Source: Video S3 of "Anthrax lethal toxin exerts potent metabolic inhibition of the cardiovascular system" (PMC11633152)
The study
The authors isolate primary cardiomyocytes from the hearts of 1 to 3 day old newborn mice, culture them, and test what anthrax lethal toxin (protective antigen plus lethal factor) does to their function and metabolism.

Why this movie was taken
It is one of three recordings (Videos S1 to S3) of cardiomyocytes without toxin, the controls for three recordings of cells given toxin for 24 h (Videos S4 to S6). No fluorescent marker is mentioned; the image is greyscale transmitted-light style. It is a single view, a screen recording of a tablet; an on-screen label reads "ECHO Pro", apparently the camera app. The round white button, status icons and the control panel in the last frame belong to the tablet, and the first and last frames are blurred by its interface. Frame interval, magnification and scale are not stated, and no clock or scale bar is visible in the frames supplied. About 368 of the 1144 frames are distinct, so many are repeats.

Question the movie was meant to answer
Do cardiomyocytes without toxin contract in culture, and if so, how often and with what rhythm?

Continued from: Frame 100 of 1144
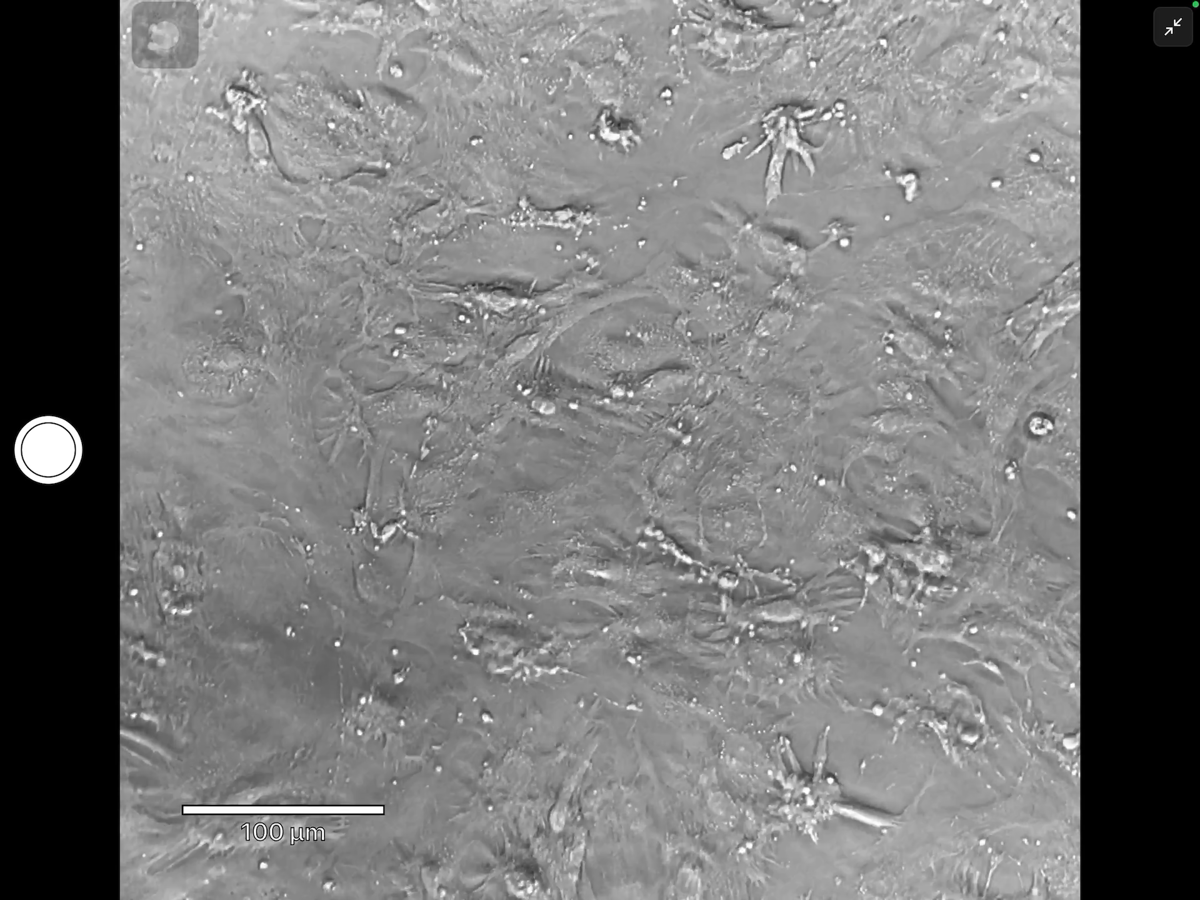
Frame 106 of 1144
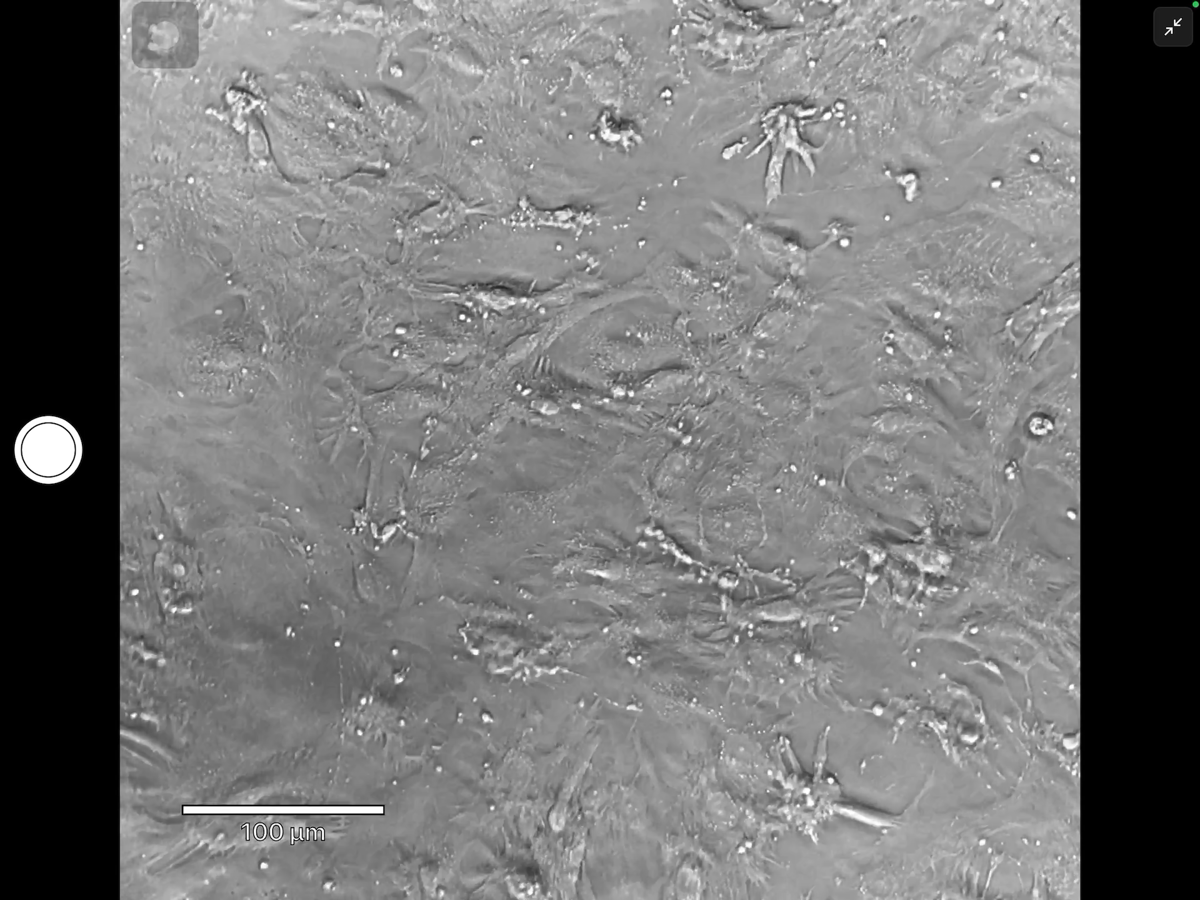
The clearest beating cells are in their relaxed phase for most of this interval. The folded granular cell keeps its bead near the outward position, and the elongated cell near the lower edge stays where it settled after relaxing, so calcium is probably low and few cross-bridges are attached. Between beats, spontaneously active heart cells drift back toward threshold; nothing in an unlabelled view reports that directly.

The rest is not complete everywhere. The small cell at the left margin shifts by about half a micrometre, and the folded cell's bead starts to edge inward at the very end. These small movements could be the pull of neighbours that fire earlier, or the first part of the next contraction.

The general softening of faint texture across the sheet has no matching displacement and is probably compression. It does not weaken the beat just completed, because that beat rests on structures moving out and back.

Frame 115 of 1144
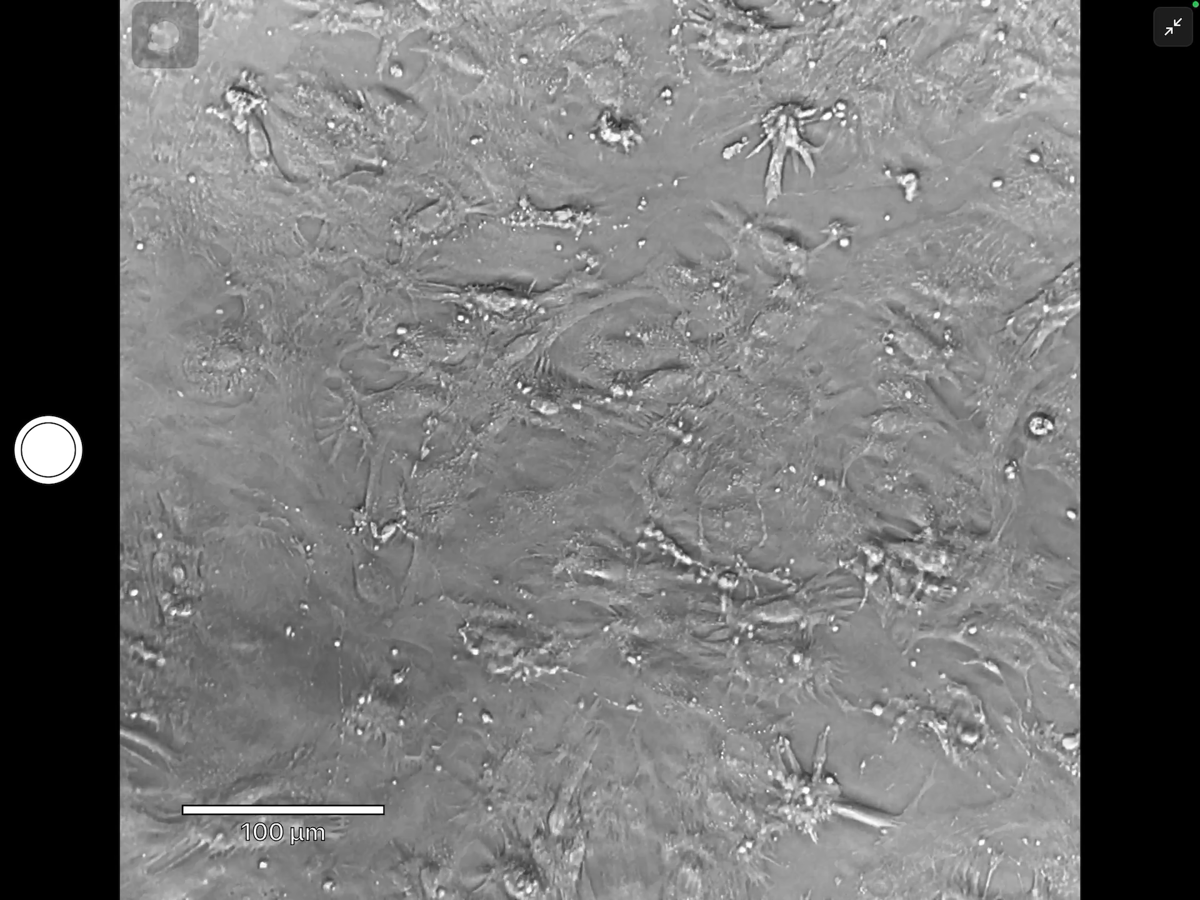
The folded granular cell contracts a second time, so the first beat was not an isolated twitch. From about frame 109 to 111 its bead and granules jump inward to the same place they reached in the previous contraction, and they hold there to the end. The elongated cell near the lower edge follows a few frames later, repeating its lag, and the small cell at the left margin jumps by about a micrometre in the same few frames.

The second shortening starts about 33 frames after the first. Return to the same position with each shortening suits sarcomeres working between fixed adhesions, as in a healthy attached myocyte. The fixed order between cells tens to hundreds of micrometres apart favours a shared trigger carried by coupled cells, although the junctions themselves are not seen.

The knotted cluster on the opposite side of the sheet also shifts, by less than half a micrometre, and beads on thin areas stay put, which excludes drift. Two beats give one interval, not yet a rhythm.

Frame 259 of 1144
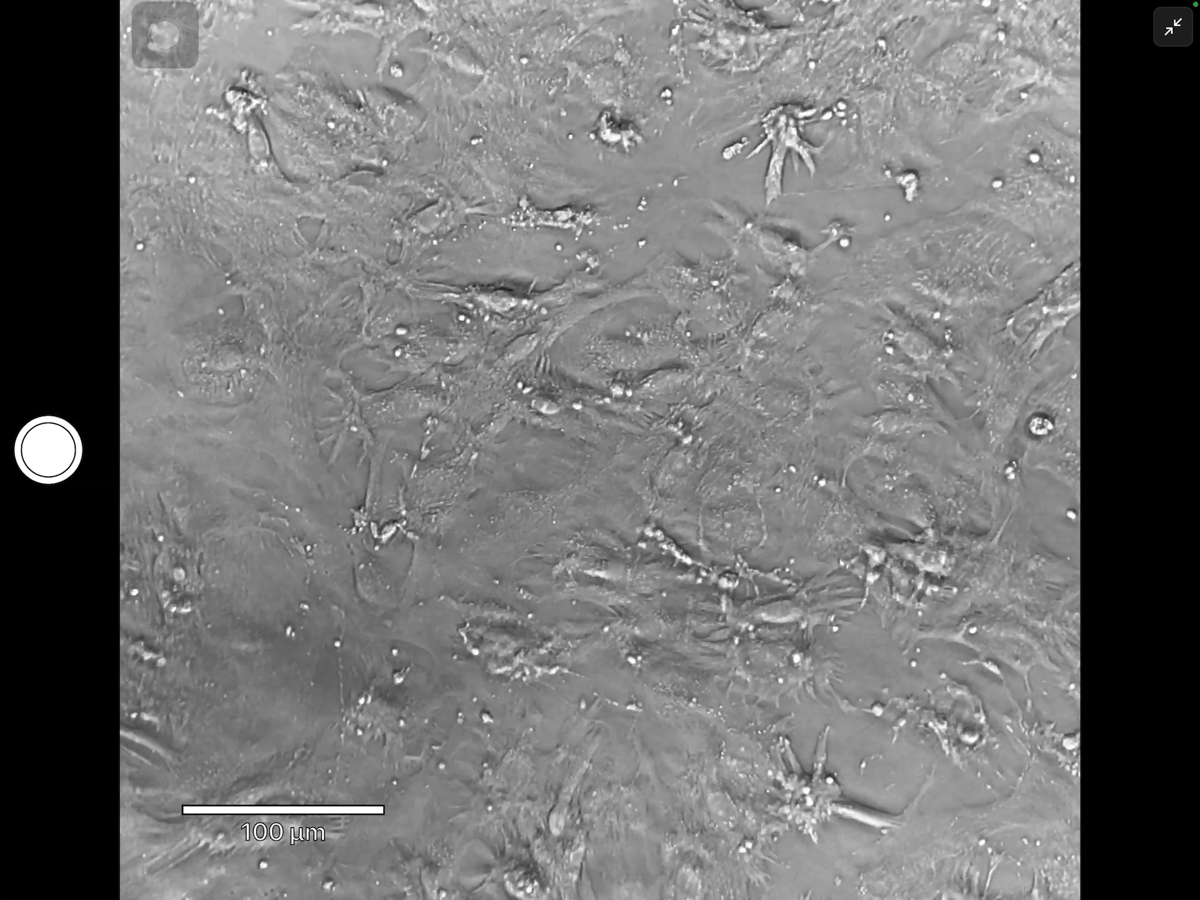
The sheet beats repeatedly through this interval: the folded granular cell shortens six more times, each time drawing its bead inward and letting it return, and it is in the shortened phase at the end. The elongated cell near the lower edge and the small cell at the left margin move with the same beat, and cells across the sheet share it. The architecture is unchanged because each contraction is fully reversed; adhesions hold the margins while calcium rises and falls inside.

The spacing is about 17 frames for the first few beats and then roughly doubles, to 30 to 36 frames, from about frame 165. Shortening, hold and relengthening all stretch together, in every cell that can be followed. A true slowing would be expected mainly to lengthen the rest between beats, so uneven timing of the recording is the likelier cause, though a real change of rate is not excluded.

The stout-armed bodies are rocked by only about half a micrometre with the beat and keep their arms in place, as passive or weakly active cells would be.

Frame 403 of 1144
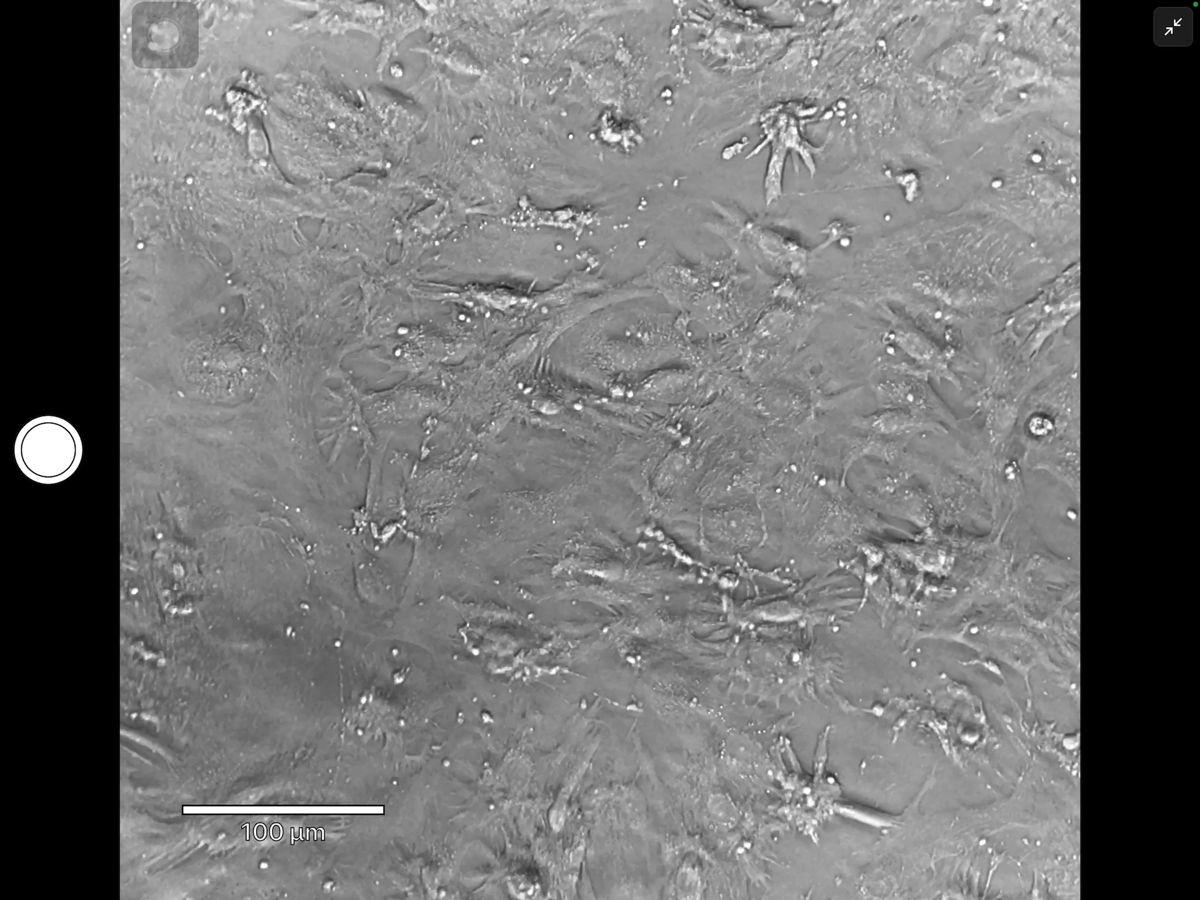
The sheet keeps beating, and the contraction can be counted: the folded granular cell shortens seven times in this interval and is relaxed at the end, just before its next shortening. From about frame 300 the beats come every 16 to 17 frames and repeat evenly, so this is a rhythm rather than scattered twitches. The wider spacing at the start of the interval ends abruptly in all cells together, which again suits recording timing better than a pacemaker changing speed.

A regular cycle needs each step to finish before the next begins: calcium must be pumped back into the sarcoplasmic reticulum and out of the cell, and enough ATP must be made to release myosin and run the pumps. The bead returns to the same outward position each time, so relaxation keeps up with the rate.

Cells far apart in the sheet share the beat, which would be hard to explain unless they are coupled. Near the centre, some structures move twice in each cycle, perhaps because two cells on either side pull at different moments. Attachments and contacts do not change.

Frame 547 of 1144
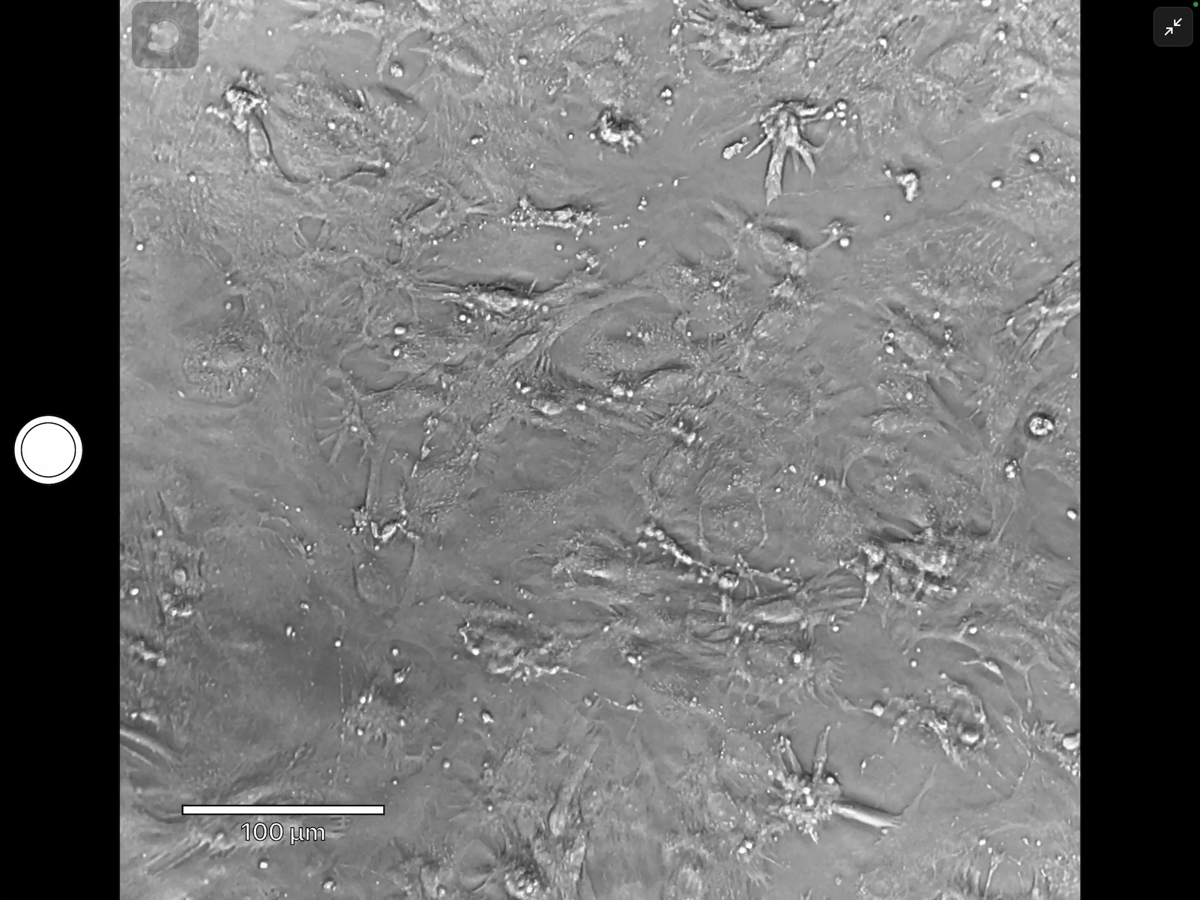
The sheet goes on beating evenly, and the current frame catches the folded granular cell as it relengthens after its ninth shortening of the interval. Its bead lies inward at about frames 541 to 545 and is moving back out by the end. The beats follow one another at about 16.6 frames, with little variation.

This is the behaviour of muscle with a dependable trigger: each depolarisation probably releases a similar amount of calcium, giving a similar pull, and each relaxation restores the same length. The bead moves about 2 µm, a small part of the cell's length, because adhesions to the dish oppose shortening.

The beat is shared but not identical everywhere. The elongated cell near the lower edge trails the folded cell by roughly a tenth of a cycle, while granular cells on the opposite side move less and less regularly. Whether these are weakly coupled muscle cells or passive neighbours cannot be told here. Softer or sharper texture does not mark the phase reliably; displacement does.

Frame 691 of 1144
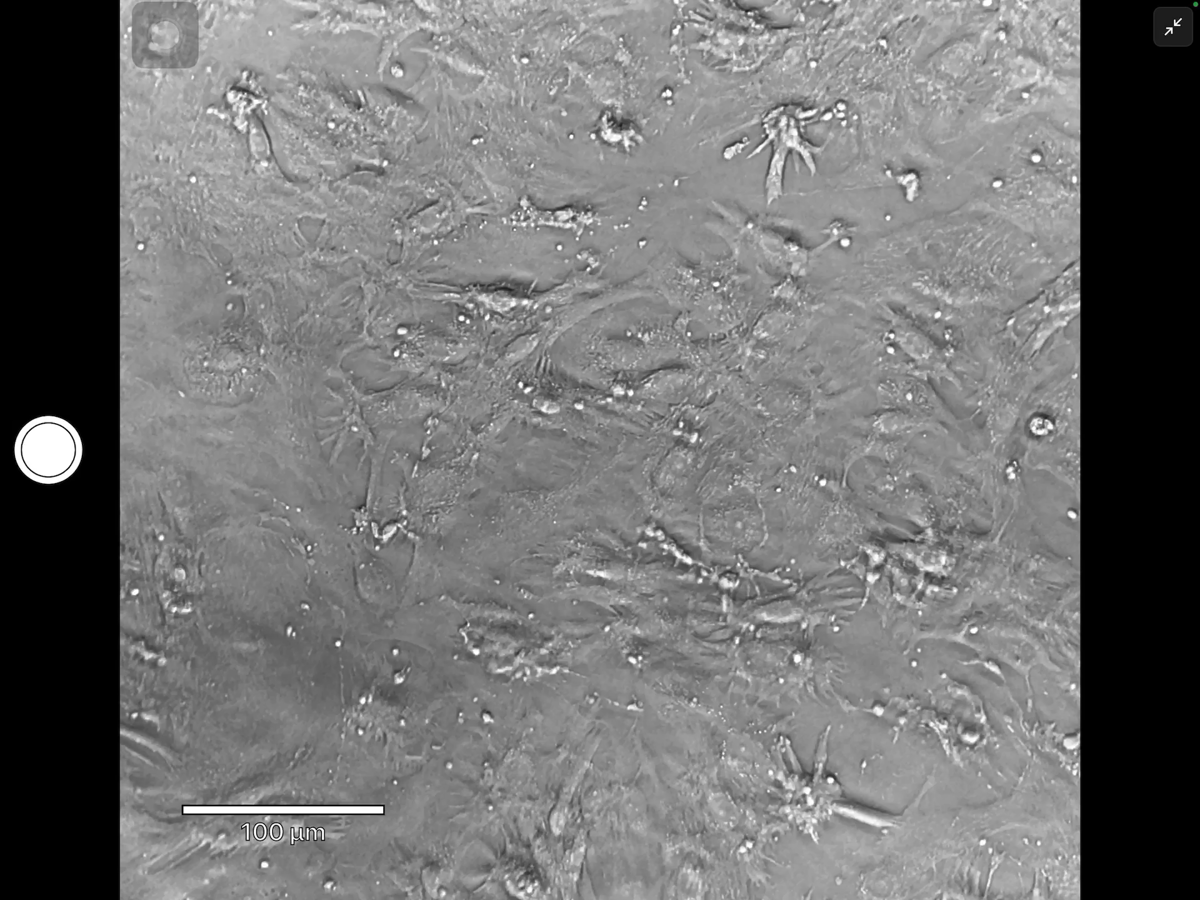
The sheet continues its regular beat, and the interval ends with the folded granular cell newly shortened, not relaxed. Nine contractions begin in this interval, about 16.7 frames apart, the last a few frames before the current one. Its dark fold is pronounced and its bead is drawn in, which supports reading the folded, inward form as the contracted state.

The comb of ridges on the central cell looks more distinct at the same moment. This central region moves about twice in each cycle, so its ridges cannot be used as a simple marker of relaxation; it is probably pulled by neighbours on more than one side, or contracts in two parts.

Beneath this, calcium is probably high in the folded cell and myosin is still cycling, with clearance to follow. No cell detaches or rounds up, and the travel of the bead shows no steady decline, so the untreated cells carry the work of repeated beating without visible fatigue over this stretch.

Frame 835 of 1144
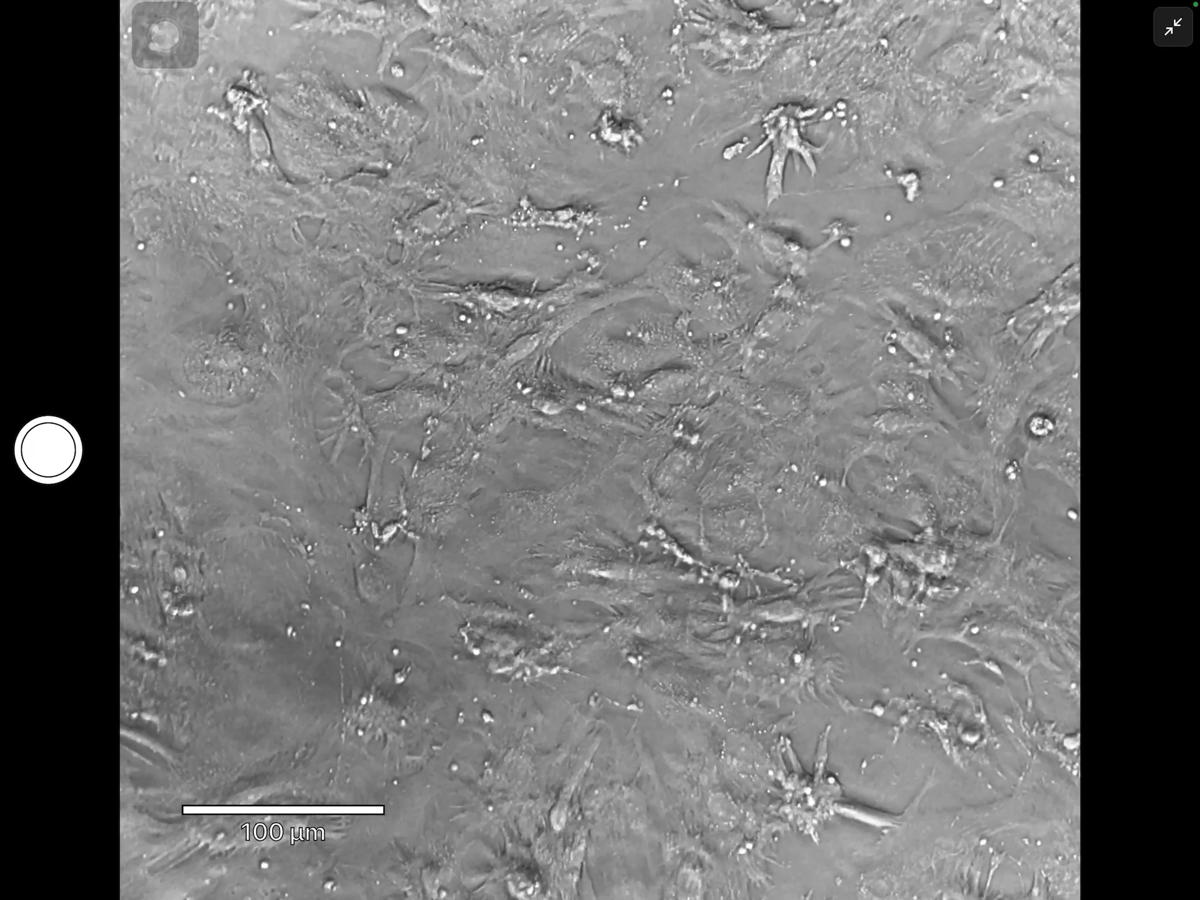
The sheet beats on through this interval and ends with the folded granular cell relaxed. Eight contractions begin here, at the same spacing as before, and by the current frame its bead has moved out again and the dark folds it had at the start are flatter. Start and end therefore sample opposite phases of one repeating beat, and the difference between them is not a slow change in the sheet.

Flattening here means that the cell is being pulled back to length: calcium is probably low, myosin has let go, and the adhesions and stretched titin restore the shape. That it returns to the same outline after each of many beats shows no build-up of unrelaxed tension.

The small cell at the left margin also beats, though its ridges vary in clarity from cycle to cycle. The knotted cluster and its neighbours on the opposite side move by well under a micrometre with the same period, so they are not resting, but they may be carried by stronger cells.

